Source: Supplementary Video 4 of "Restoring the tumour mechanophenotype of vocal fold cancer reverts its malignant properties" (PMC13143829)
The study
The authors compare patient-derived vocal fold cancer cell lines from an early tumour (T1, vocal fold still mobile) and an advanced tumour (T3, vocal fold immobile), and test how the cells respond to their matrix and to mechanical stimuli.

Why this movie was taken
It is one of a set filming T1 or T3 cells on soft gel (0.5 kPa), stiffer gel (50 kPa) or plastic, with different coatings. Here, T3 cells (UT-SCC-103) were seeded sparsely as single cells on a 50-kPa hydrogel coated with collagen I and fibronectin. No drug or blocking antibody is mentioned. Single panel, greyscale transmitted light, with no fluorescent marker. Incucyte ZOOM, ×10 objective, one image every 2 h for 116 h according to the caption (the methods give 96 h); the file repeats images, with about 55 distinct ones. No clock, label or scale bar is visible in the two frames checked; the condition comes from the caption and file order.

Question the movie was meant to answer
How do T3 cells grow, spread and arrange themselves over several days on a substrate of this stiffness?

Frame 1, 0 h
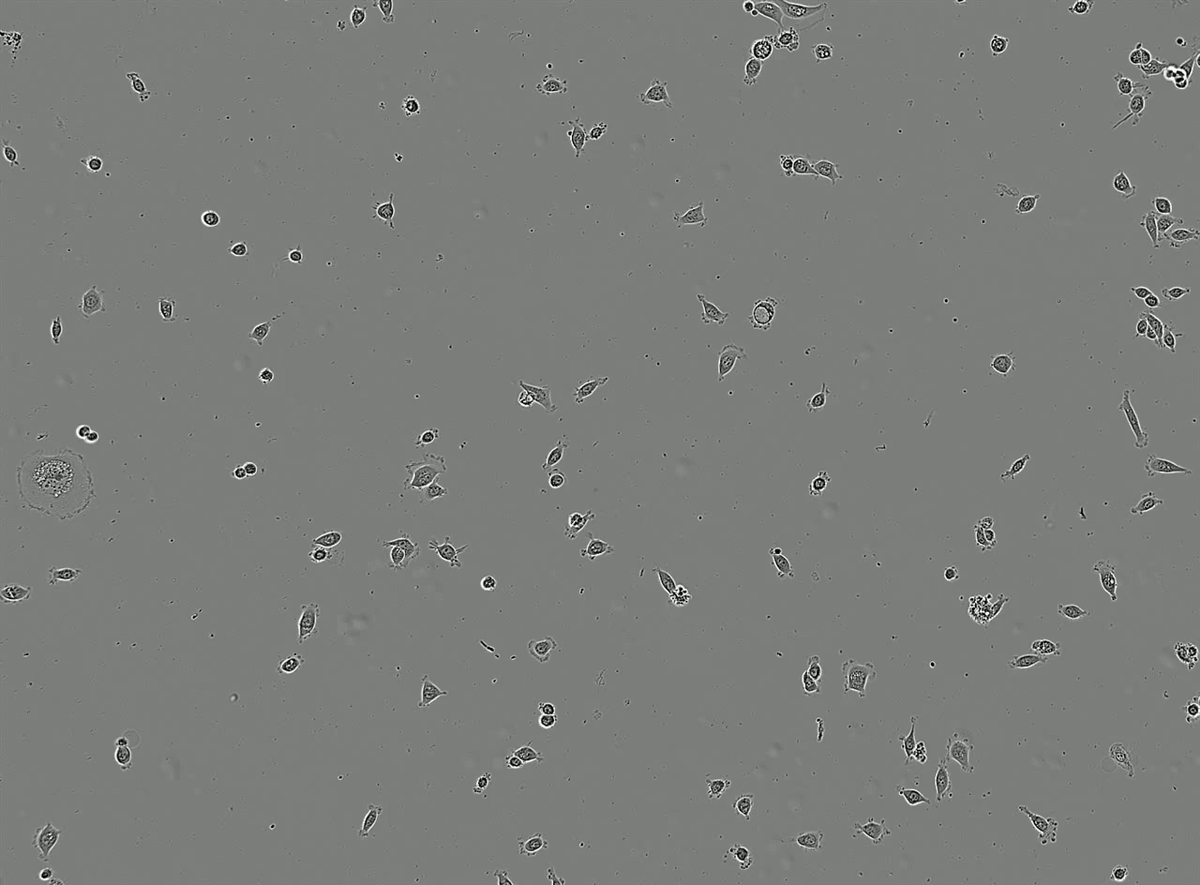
These are squamous carcinoma cells from an advanced (T3) vocal fold tumour, seeded sparsely on a stiff gel whose collagen I and fibronectin coating gives their integrins something to bind. In adherent cells generally, bound integrins cluster into adhesions linked to actin; actin polymerisation pushes the edge outward while myosin pulls on the adhesions, and a substrate that resists the pull tends to favour spreading, migration and proliferation. Carcinoma cells that keep epithelial character also join through cadherin junctions, so growth and cell–cell cohesion together should decide whether they scatter or build islands and a sheet. The film follows that balance over days.

At the first image the cells have attached but mostly not finished spreading. Some are still compact and refractile, with little visible lamella; many have short, knobbly protrusions around the body, probably early adhesive extensions or blebs, and others are already triangular or spindle-shaped, so adhesion is advancing unevenly. Most sit alone or in twos and threes; a still image cannot tell whether these pairs are recent daughters, cells that met, or incompletely dissociated clumps. One huge, flattened cell with a granular centre stands out, possibly polyploid or senescent. A few granular, fragmented bodies are probably dying cells. Most of the matrix remains unoccupied.

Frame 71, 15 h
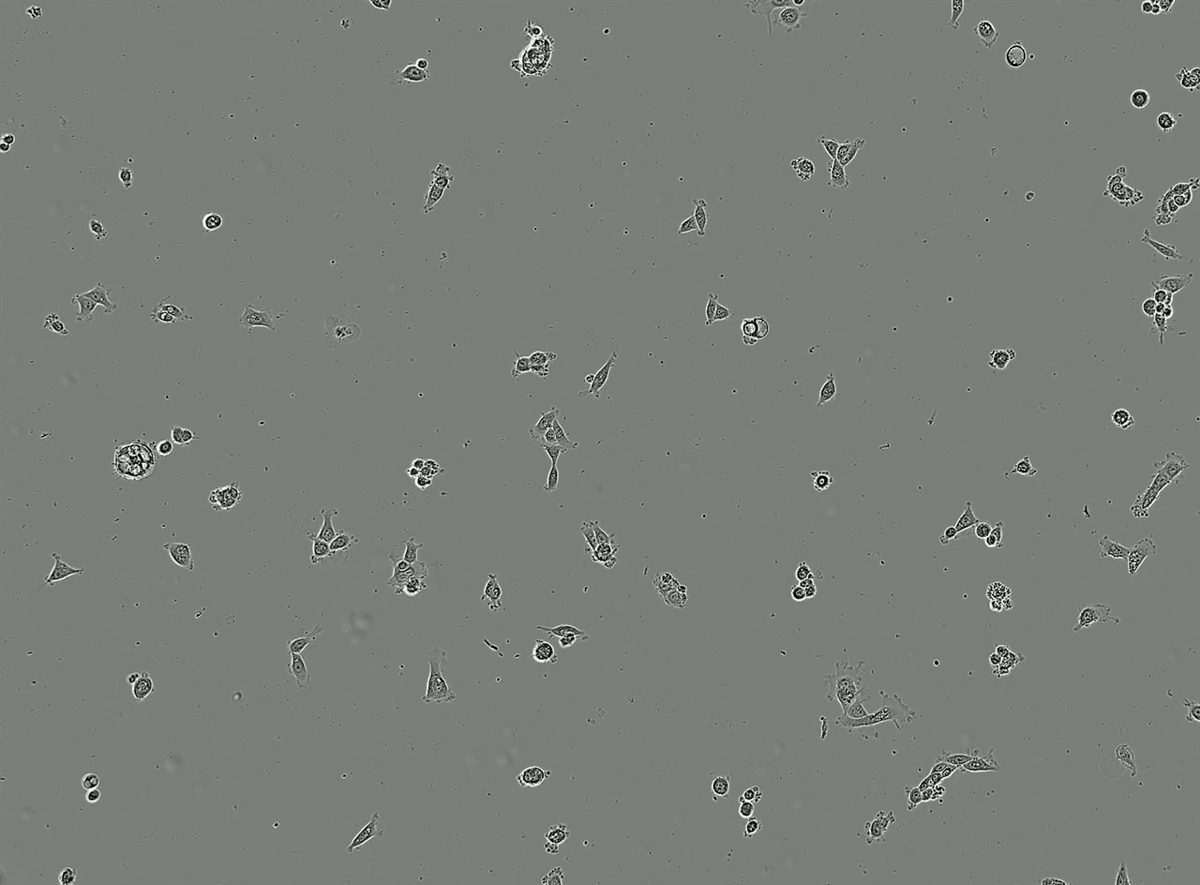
The T3 cells are changing from scattered singles into small cohesive groups, through both division and encounter. One isolated triangular cell gives way within about 3 h to two equal round cells, which flatten again side by side: almost certainly a mitosis whose daughters stay together. Near the centre, motile cells come together, and two small groups join into a chain between 12 and 15 h. Contacts that last after collision suggest adhesion, probably through cadherins, though no junction is labelled. Elsewhere, tight clusters of three to six cells are now common, while single cells are fewer and most of the matrix is still bare.

Spreading is not steady: many cells remain compact and knobbly despite the stiff substrate, so cell–cell cohesion and cortical tension may be competing with matrix adhesion. The giant cell keeps its wide lamella to about 6 h, retracts it between 8 and 11 h, and by 13–15 h is a round body about half as wide, packed with clear compartments; stress, dying or renewed contractility could each explain this. A smaller cell above the centre has held one or two large clear compartments since the first image, so vacuolation is not confined to the giant. Some granular bodies called dying earlier persist, so that label is less certain.

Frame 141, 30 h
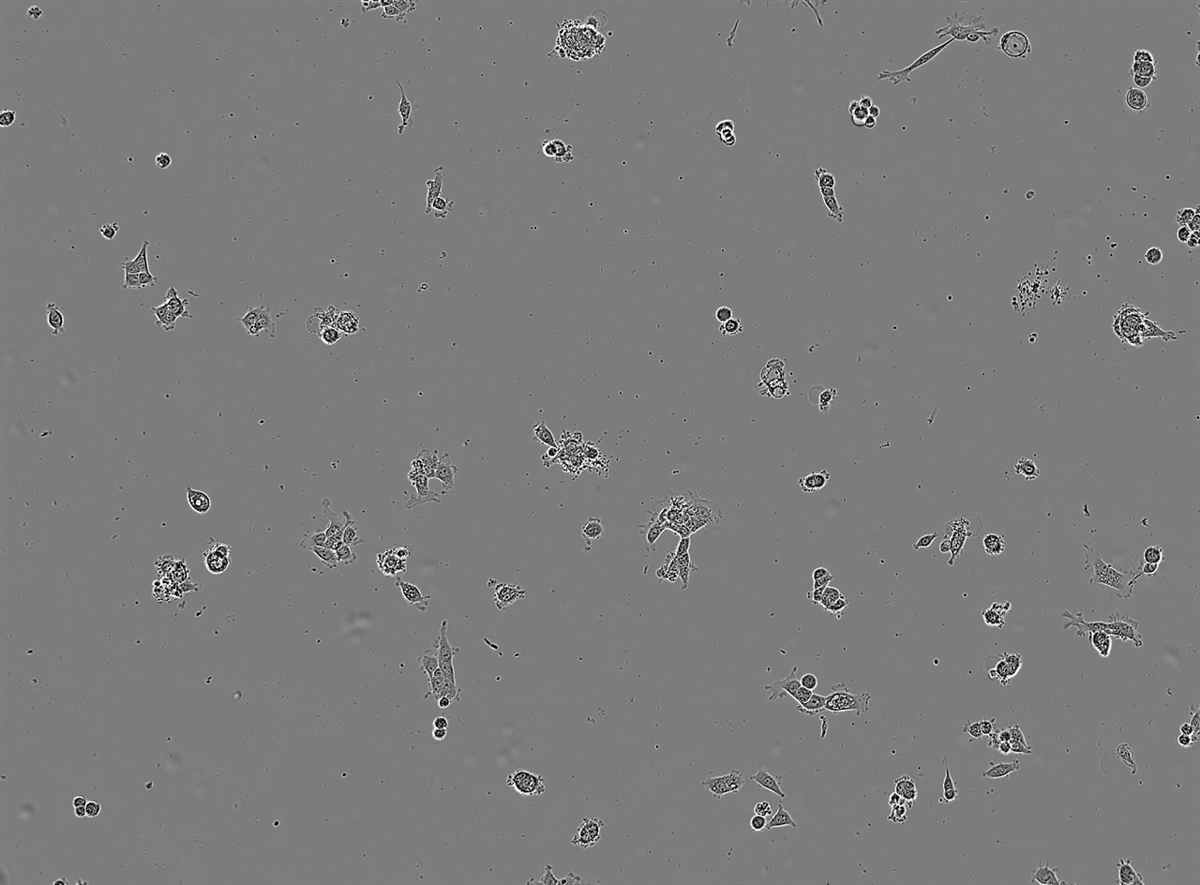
The T3 cells are growing as small cohesive islands, but death and instability offset much of the gain, so most of the matrix is still bare. One three-cell group draws into a compact knot around 20–22 h, then re-flattens by 25 h. It shows a rounded cell, possibly mitotic, at 27 h and is a flat island of about five or six cells at 30 h. Islands therefore seem to alternate between contractile compaction and lamellipodial spreading while staying joined. The triangular body to its lower right is not a lone cell but the flattened daughter pair of the early mitosis: its two cells are distinct at 17 h, round up at 19 h and re-flatten. Two small round cells touch them at 25 h, and an elongated group of about five lies there by 30 h, through division, capture or both.

Loss is also visible. The vacuolated giant cell leaves its place after 15 h, and a ragged mass, probably its remains, appears several cell widths away at 17 h and further off at 19 h. By 23 h only granular bodies with thin, clear blisters remain there, which favours detachment and death over contractility. On the far side of the field, a rounded cell breaks into granules at 23 h, and loose fragments lie near its site from 25 to 30 h. Some groups turn densely granular and knobbly, which could be apoptotic or reversible blebbing. Near the top edge, a long, drawn-out cell shows that strong spreading persists too.

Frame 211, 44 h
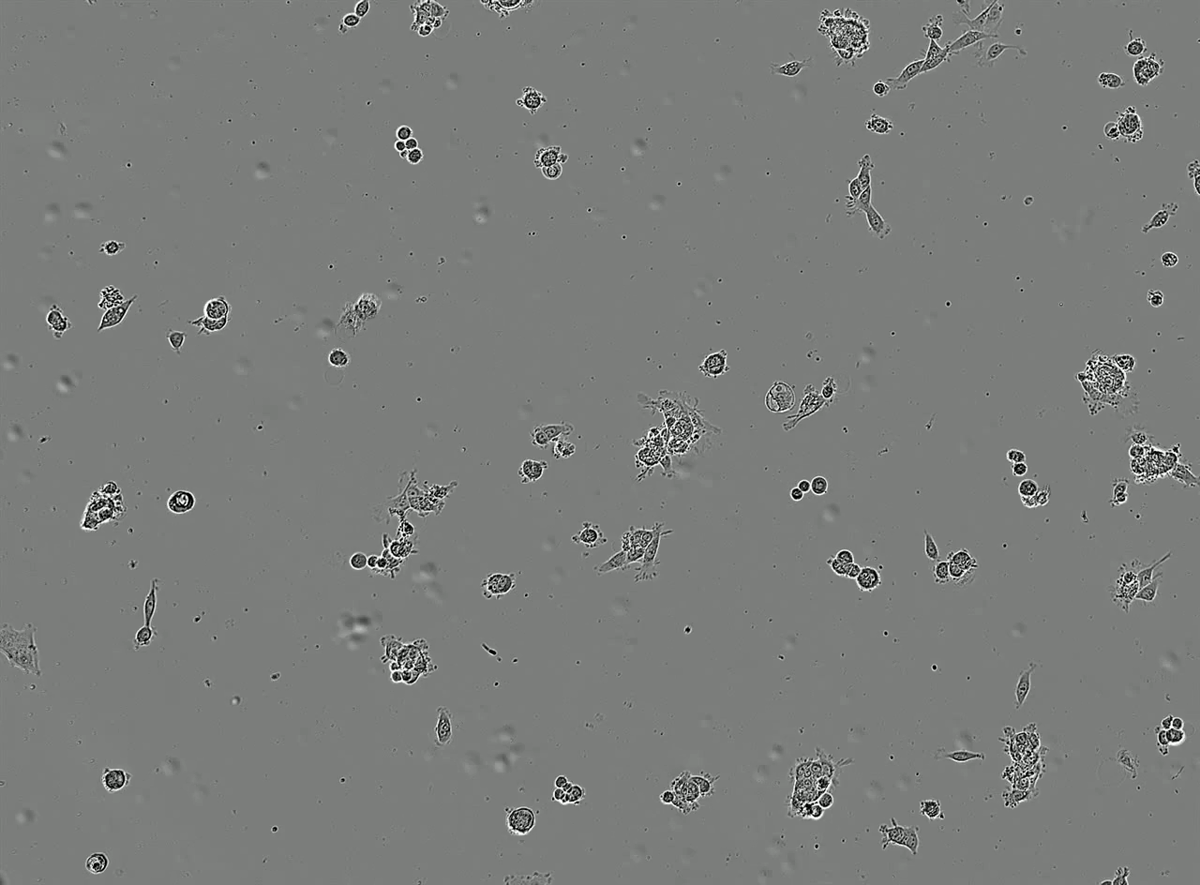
The T3 islands are now enlarging largely by migrating into one another, with division probably adding cells more slowly. The flat island of five or six cells polarises, draws out a long tail by 39 h, shortens again, and by 44 h has joined a neighbouring cluster. Nearby, two groups link into a column around 39 h, then round up into one compact knot by 42–44 h. Near the centre, two adjacent clusters, still apart at 40 h, are one mass with a wide lamella by 42 h. Front protrusion with rear contraction probably moves each group, while cell–cell adhesion and shared actomyosin tension pull merged groups together.

Cohesion is not absolute: one cell leaves the polarising island at about 37 h and crawls alone. Compaction is reversible too: in the upper right, a chain of about three cells rounds up by 32 h, sits as one compact knot at 34–36 h, then stretches into about four linked spindles by 44 h. Any division inside the knot was hidden.

At the upper left, a granular body with a thin, clear blister parts from its round partner by 40 h and stays granular to 44 h. That favours dying over reversible blebbing there; its streaked outline at 44 h is blur, not a lamella. Most matrix remains bare.

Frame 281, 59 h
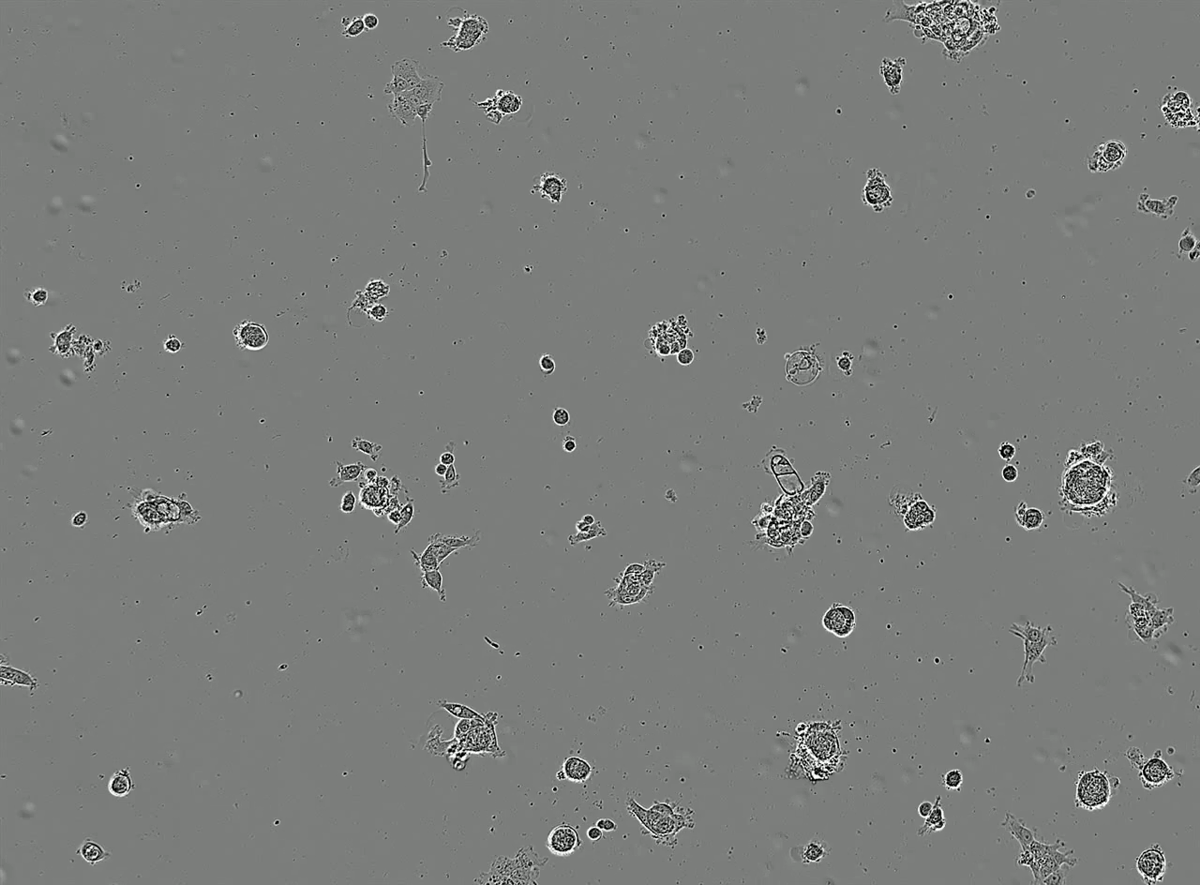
The T3 islands are now sorting toward compact, spheroid-like aggregates rather than joining into a sheet, even on a stiff, integrin-binding matrix. Two right-hand clusters touch through a spread edge at about 47 h, become one ragged mass by 52 h, elongate, then round up by 59 h. Below and to their left, a chain of round cells tightens more steadily into a smooth ball with blurred cell outlines. Cell–cell adhesion plus shared cortical actomyosin tension is probably outpulling matrix adhesion there.

The balance is still reversible: the central island flattens and stretches into a long band by 53–55 h. By 57 h two separate groups lie near its former ends, most simply by rupture and recoil, and both are compact at 59 h. Near the top, another group stays flat, trailing a thin tail.

Growth continues: a lone spindle is replaced by two small round cells at 52 h, probably its daughters, and a small spread group occupies that area by 59 h. A cell beside the central cluster now holds large clear compartments, either vacuoles or engulfed cells. It is not unique: the cell above the centre still carries those it had in the first image, and an aggregate at the left holds some as well.

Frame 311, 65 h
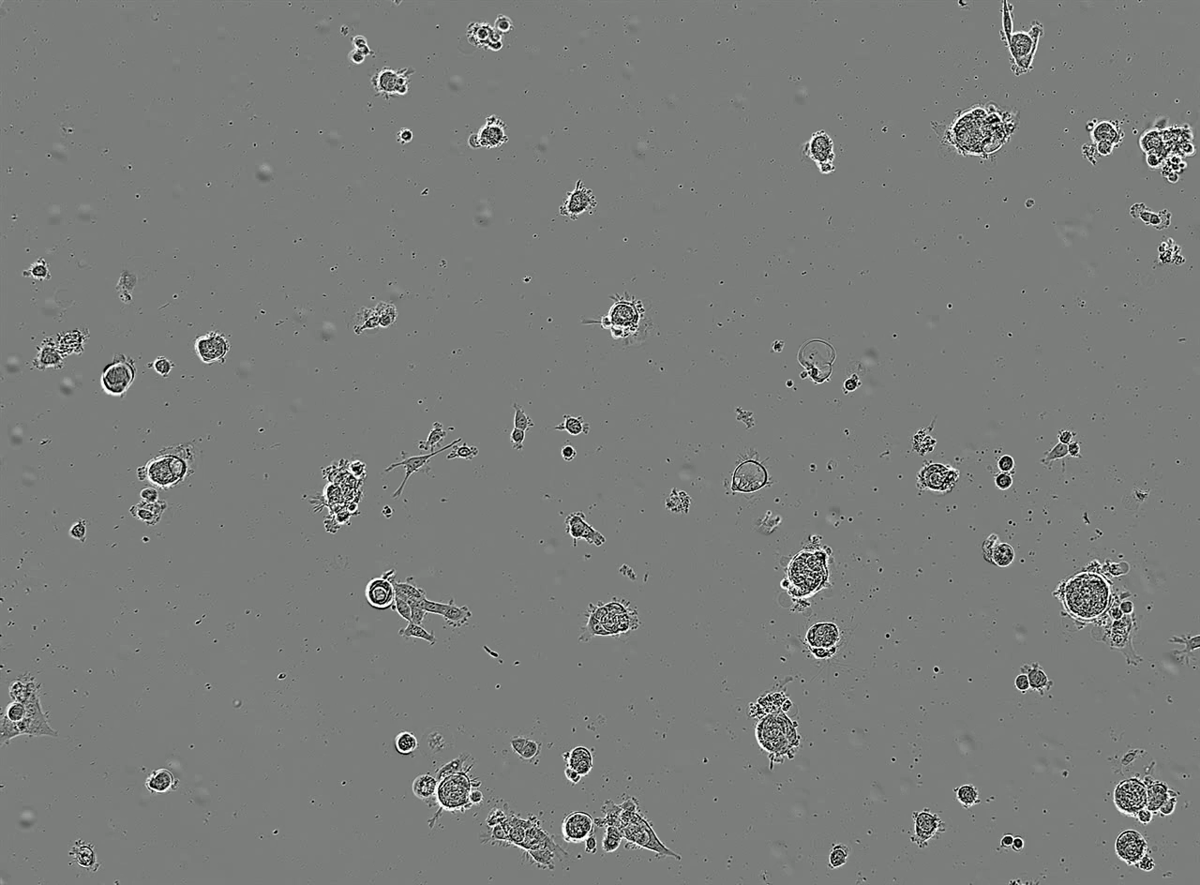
The T3 aggregates are now rounding up faster than they spread, and they grow by capturing neighbours. The largest right-hand ball gains a sharper, smoother outline, and between 63 and 65 h it meets the flat four-cell group below it, which becomes a fringe on its flank. Such fringes could be drawn in later by shared actomyosin tension. The central cluster also smooths into an oval, while the tailed group near the top retracts its tail, re-spreads, then rounds up.

Spreading machinery remains functional: a flat group left of centre knots up by 63 h and flattens again by 65 h, beside a bright round cell or small ball, and thin spindles now lie apart from the nearby cluster. So matrix adhesion is being outcompeted, not lost.

The compartment-bearing cell leaves the central cluster, and its several spaces give way to one large clear one, favouring fusing vacuoles over engulfed cells. Ragged granular material, blebbing or dying cells, gathers on one side of the lower ball, perhaps excluded as the cohesive core tightens.

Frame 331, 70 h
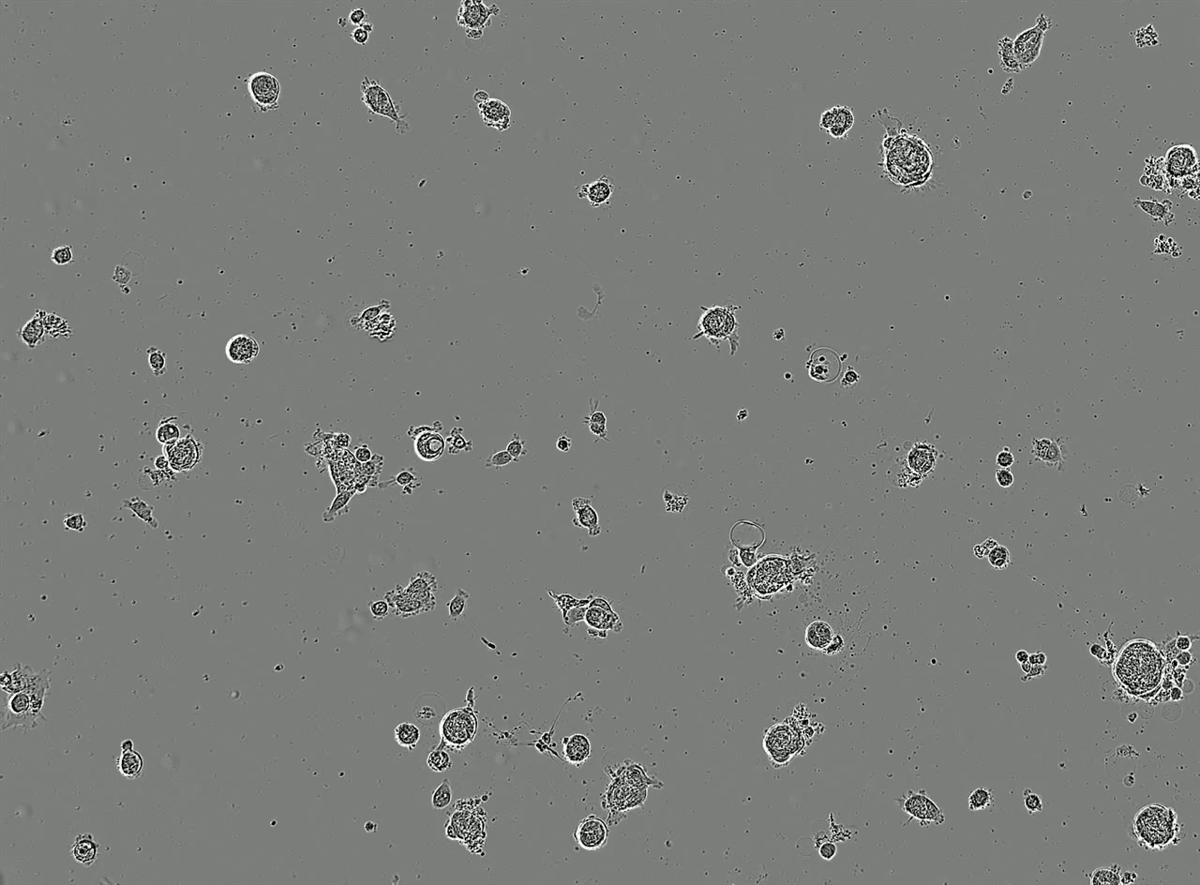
The compact T3 aggregates are now moving and fusing as units. The largest right-hand ball shifts by more than its own width, mostly between 65 and 67 h, and stays smooth. Its fringe persists as separate satellite cells, so the predicted drawing-in has not happened yet. Below it, a cluster of two or three rounded masses becomes one ball by 67 h and is smoother by 70 h, the rapid rounding expected if cohesion and cortical tension minimise surface. Another group travels across the centre behind a long tail, then shortens.

Matrix attachment may be getting tenuous. A smooth ball at the left disappears after 67 h while a similar one appears on distant bare matrix, probably detachment and resettling, though identity cannot be proven. Elsewhere, the compact cluster left of centre flattens and extends a tail, so spreading remains reversible.

The vacuolated cell now abuts the central cluster as a thin-walled, clear balloon beside a small dense body. The cell above the centre looks much the same and appears to have held clear compartments for nearly 70 h, so sustained fluid filling fits better than acute dying, at least there.

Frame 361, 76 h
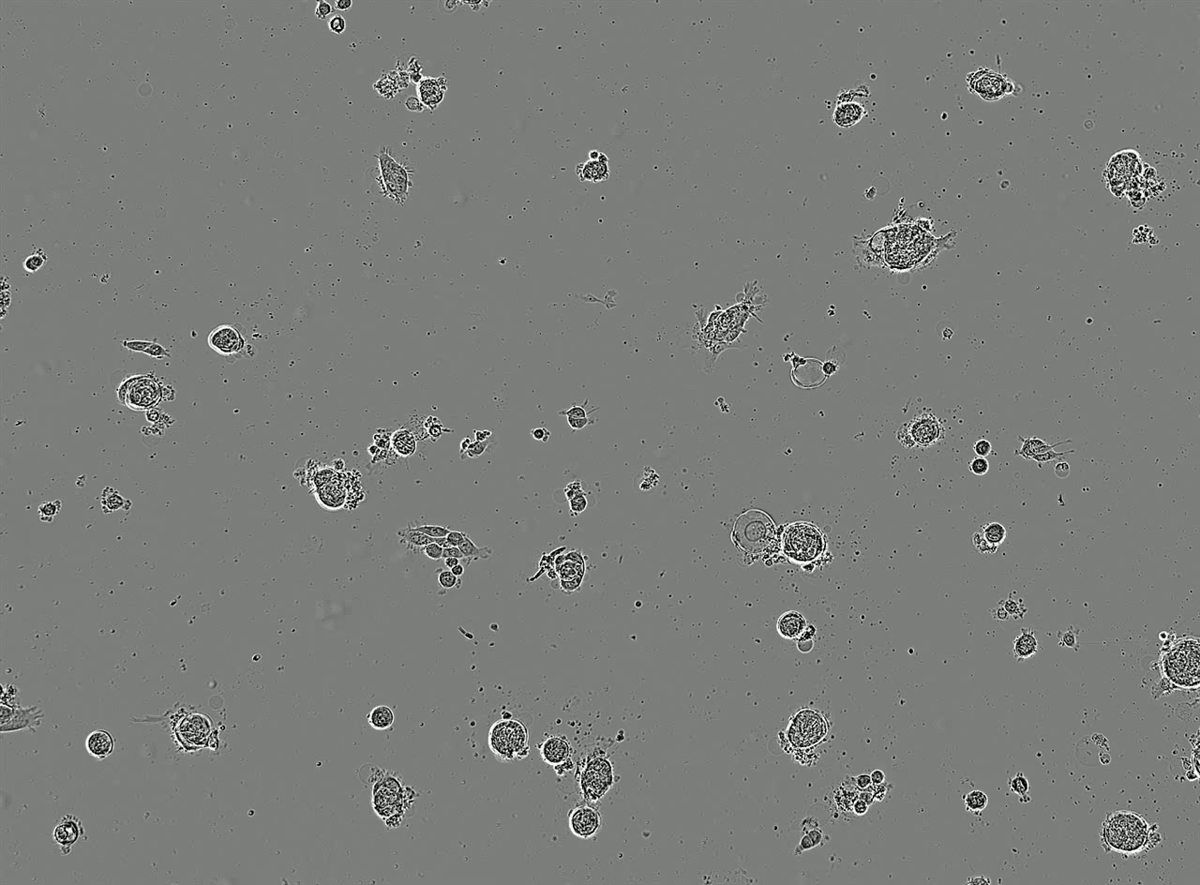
The T3 aggregates are still switching between spreading and rounding, so compaction is not one-way. The big upper-right ball puts out protrusions from 72 h and by 76 h has flattened with lamellae on both sides; the spiky group below-left of it also stretches out. Left of centre, a compact group unrolls between 74 and 76 h into a flat island of distinct cells with round ones attached. Its integrin adhesion and actin protrusion can evidently still overcome cohesion quickly. The opposite happens in the central cluster, which elongates behind thin processes until 74 h, then snaps into a smooth ball, probably by actomyosin contraction as adhesions release.

The largest right-hand ball travels to the field edge, and several lower balls gather without fusing. A smooth upper-left ball vanishes by 72 h, again suggesting detachment.

The balloon beside the central cluster enlarges and by 74 h contains a round inner body, so imminent death looks less likely and engulfment is possible again; sustained fluid filling of a vacuole also fits.

